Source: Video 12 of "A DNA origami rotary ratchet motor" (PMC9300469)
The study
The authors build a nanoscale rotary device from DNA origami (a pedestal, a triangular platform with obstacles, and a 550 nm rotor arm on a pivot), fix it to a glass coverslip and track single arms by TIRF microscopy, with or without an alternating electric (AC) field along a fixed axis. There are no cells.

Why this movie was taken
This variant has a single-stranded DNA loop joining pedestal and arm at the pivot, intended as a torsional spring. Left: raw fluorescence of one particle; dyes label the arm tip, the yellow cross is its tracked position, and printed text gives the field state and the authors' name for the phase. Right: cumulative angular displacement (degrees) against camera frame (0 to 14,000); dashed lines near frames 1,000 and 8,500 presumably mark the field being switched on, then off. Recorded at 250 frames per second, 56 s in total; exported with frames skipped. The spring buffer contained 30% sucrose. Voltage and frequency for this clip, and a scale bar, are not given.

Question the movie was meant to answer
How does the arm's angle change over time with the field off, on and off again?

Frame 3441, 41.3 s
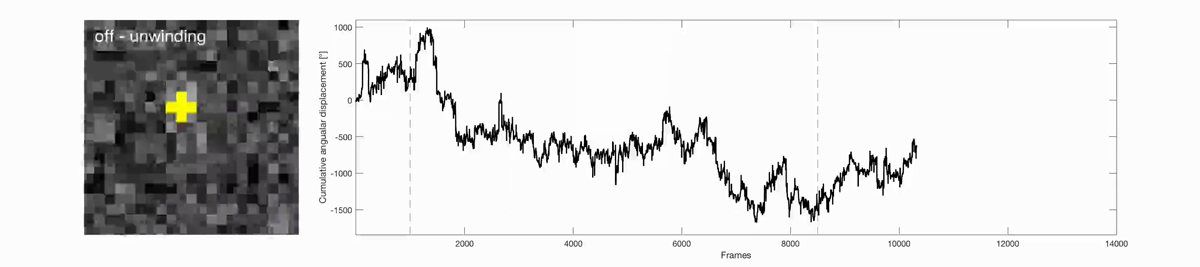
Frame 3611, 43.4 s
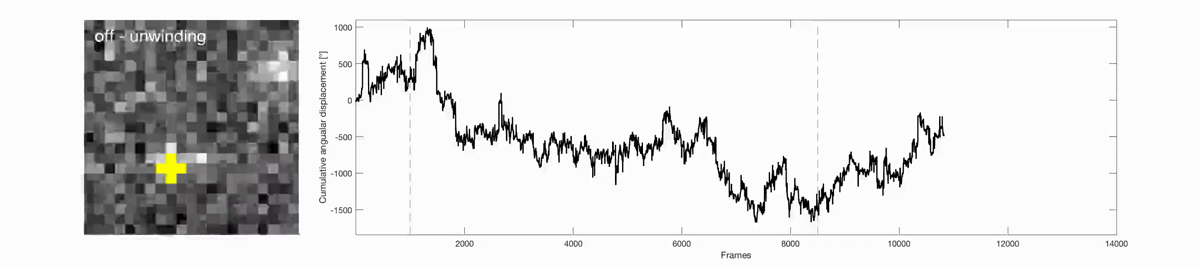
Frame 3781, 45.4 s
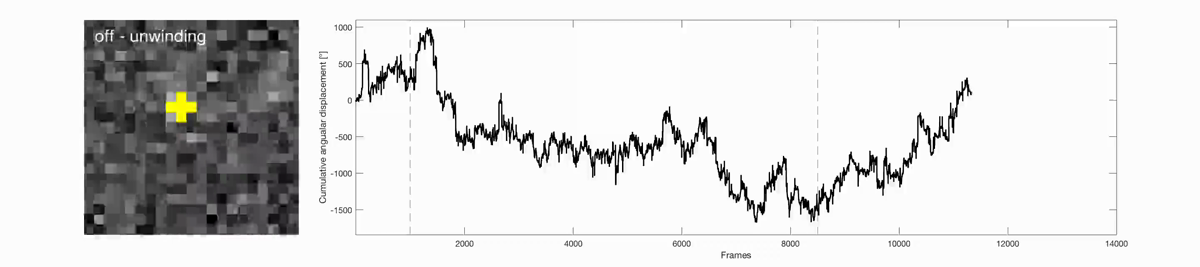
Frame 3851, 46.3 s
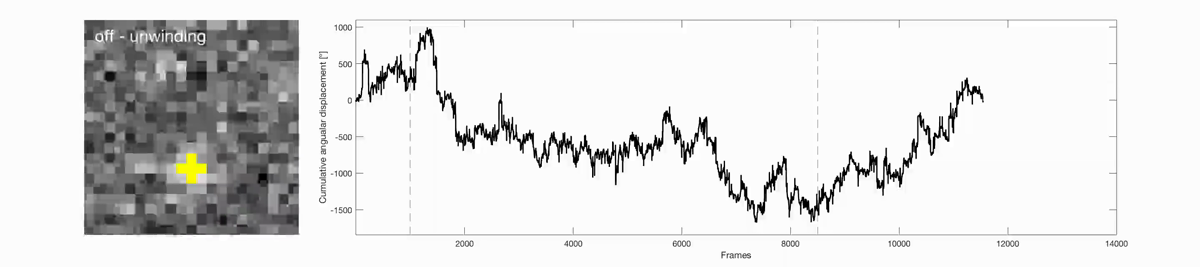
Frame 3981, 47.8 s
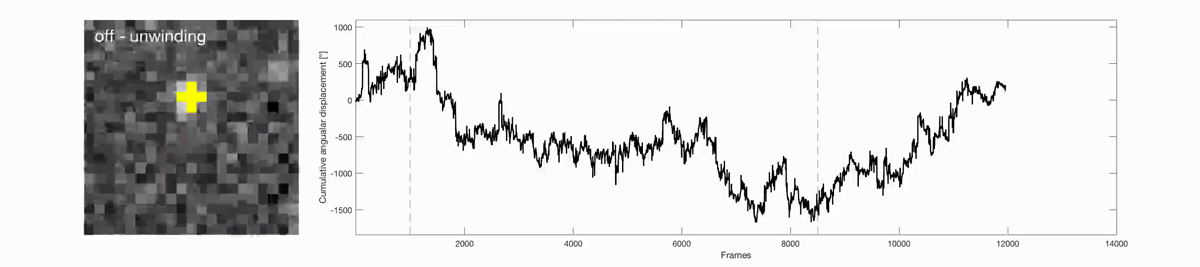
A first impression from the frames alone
The plotted angle shifts by a fraction of a turn relative to tip position, which a whole-turn miscount cannot cause. Seen, reading the plot to perhaps ±75°: with the tip on the upper flank, the angle modulo 360° is about 20° at 41.3 s and 10° at 43.2 s, but about 100° at 45.4 s and 150 to 200° at 47.8 to 48.0 s. With the tip on the lower-left flank it is about 270° at 43.4 s but about 350° at 49.4 s. From 45 to 51 s the positions and angles agree reasonably well with each other. So the register appears to move by roughly 80 to 140° between about 43.4 and 45.4 s, in the unwinding direction. Established: an unwrapped angle must repeat modulo 360° at the same tip position, and a miscounted turn preserves this. Inference: partial angle steps are lost or added when the tip is unmarked, or the assumed pivot centre shifts, or the plot is smoothed or lags the image. If such slips favour one direction, they would add false winding or unwinding.

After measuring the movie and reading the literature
Published rotor angle drifts away from arm position
In both DNA-motor movies with a torsion spring, the plotted running angle drifts by fractions of a turn within about a second away from where the marked arm tip points, so turn counts read from these plots are unreliable; the cause is not established.

First, what could not be tested: the full-rate localisations, the analysis script and the source data were not available, so the cause is inferred.

The device is a DNA arm on a pivot. Its tip stays on a circle, so the running angle, however many turns have passed, must return to the same value modulo 360 whenever the tip returns to the same place. The first reader noticed that it does not, and that is correct. The tip sits on one camera pixel at 41.3, 45.3 and 47.7 s while the plotted angle modulo 360 reads 18, 92 and 180.

This is not one event. The offset between plotted and tip angle is coherent over 24 camera frames (0.50) but forgotten after about 200, or 0.8 s. An exactly unwrapped simulated angle stays coherent indefinitely. Fixed lag, wrong gain, a moving centre and smoothing fail, and a whole-turn miscount cannot do it. The statement that 45-51 s agrees well is wrong, and the 43-45 s shift is known only modulo 360.

The loss appears in 2 of 2 spring movies. Among two no-spring movies, Video 8 holds its offset for 4,400 frames while the arm mostly dwells, through a half-turn hop, and Video 7 shows one clear episode at 0 V in which the plot gains about 145 deg although the tip is in the same well before and after. That episode is only two to three plot pixels.

The likely reason is that partial steps are lost when the angle is summed. Which rule does this is open. Zeroing steps around unlocalised frames destroys register in simulation, but two to three times too slowly, and slip does not follow the local share of unmarked frames in 3 of 4 movies. Rejecting steps over about 30 deg fits the decay better, but Video 8's intact hop speaks against it.

The decay implies roughly 500-600 deg rms of false angle over the 18 s of unwinding, against a plotted change of about 1,980. Estimated slips follow the plotted direction in 6 of 6 field phases, clearly in 4, but in 0 of 2 initial phases, and some of this is expected statistically. Unwinding keeps its direction in the estimate; its size, and any turn count or spring energy derived from it, is not reliable. I do not claim that the wind-up is overstated.

The Methods passages read do not say how missing localisations are handled, and Fig. 4g and Extended Data Figs 7, 8 and 11 do not test this. I found no printed report in limited open-access searching. This is an analysis artefact in the published trace, not motor behaviour.

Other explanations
Display lag: excluded as a fixed lag; coherence peaks at lag 0 in all quarters.
Smoothed trace: a 21-frame moving average keeps register in simulation (0.8-0.9 at all separations); under 0.05.
Whole-turn miscounts: preserve angle modulo 360 (established), and exact-unwrap simulations with localisation noise stay flat.
Moving or wrong pivot: ring centre stable within about 0.3 px; an off-centre origin inside the ring gives bounded error; under 0.05.
Wrong y scale: gain scan 0.3-3 peaks at 0.99 with coherence of only 0.15; excluded.
My reading error: Video 8 read with the same code holds R 0.94-0.96 for 4,000 frames, but that arm is dwelling, and dwelling makes coherence easy (the wrong rotation sense also gives 0.45 against 0.56). For a fast arm the control is simulation only; about 0.07.
Angle taken from another tracker than the cross: should give bounded disagreement if it follows the same spot; about 0.1.

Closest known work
Nearest opened: PMC4788491 (passages): earlier rotary apparatus; notes that the tip sweeps an arc within a frame and shows apparent multi-turn rotation with direction changing from frame to frame. Same: cumulative rotation from a tracked tip is ambiguous. Different: no fractional loss of register between a published running angle and the tip, which is what is left as new.
PMC9300469 (source, opened): plots the trace, does not discuss register.
PMC11066961 (passages): similar rotor, circle-fitted centre, integrated angular displacement; no register error in the passages found.
PMC8654862 (passages): cumulative angle shown; no missing-frame rule in the passages found.
PMC13721745 (passages): cumulative rotation from instantaneous angles; no such error found.
PMC9808541 could not be opened; the Nature Physics 2023 torsion-spring paper cited in PMC11066961 was not found.

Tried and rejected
My earlier statements that gap dropping reproduces the decay, and that wind-up is overstated, are withdrawn: the first decays 2-3 times too slowly, the second is not established.
Slip bias (hidden-Markov): slip has the sign of the plotted change in 6 of 6 winding and unwinding phases, but the 5-95% range excludes zero in only 4 of 6 (Video 12: -997±336, +470±305; Video 13: -732±317, +417±57 yes; -274±352, +239±196 no). In 2 of 2 initial field-off phases the sign is opposite (-104±207, +87±111). Extending Video 12 unwinding to frame 14,000 gives +203±313, not distinct from zero. Same-sign slips are partly expected because the plotted change contains the slip. The method recovered simulated slips (rms 442, error 30 deg), but was not validated at the real noise level.
Also tried: both rotation senses, lags of ±10 steps, gain scan, ring refits; coherence across unmarked against marked middle frames showed no difference (0.42±0.12, n 29; 0.43±0.03, n 472). First rendered simulation returned nothing. Clip-at-30 and, at low noise, drop-over-60 decay too slowly.

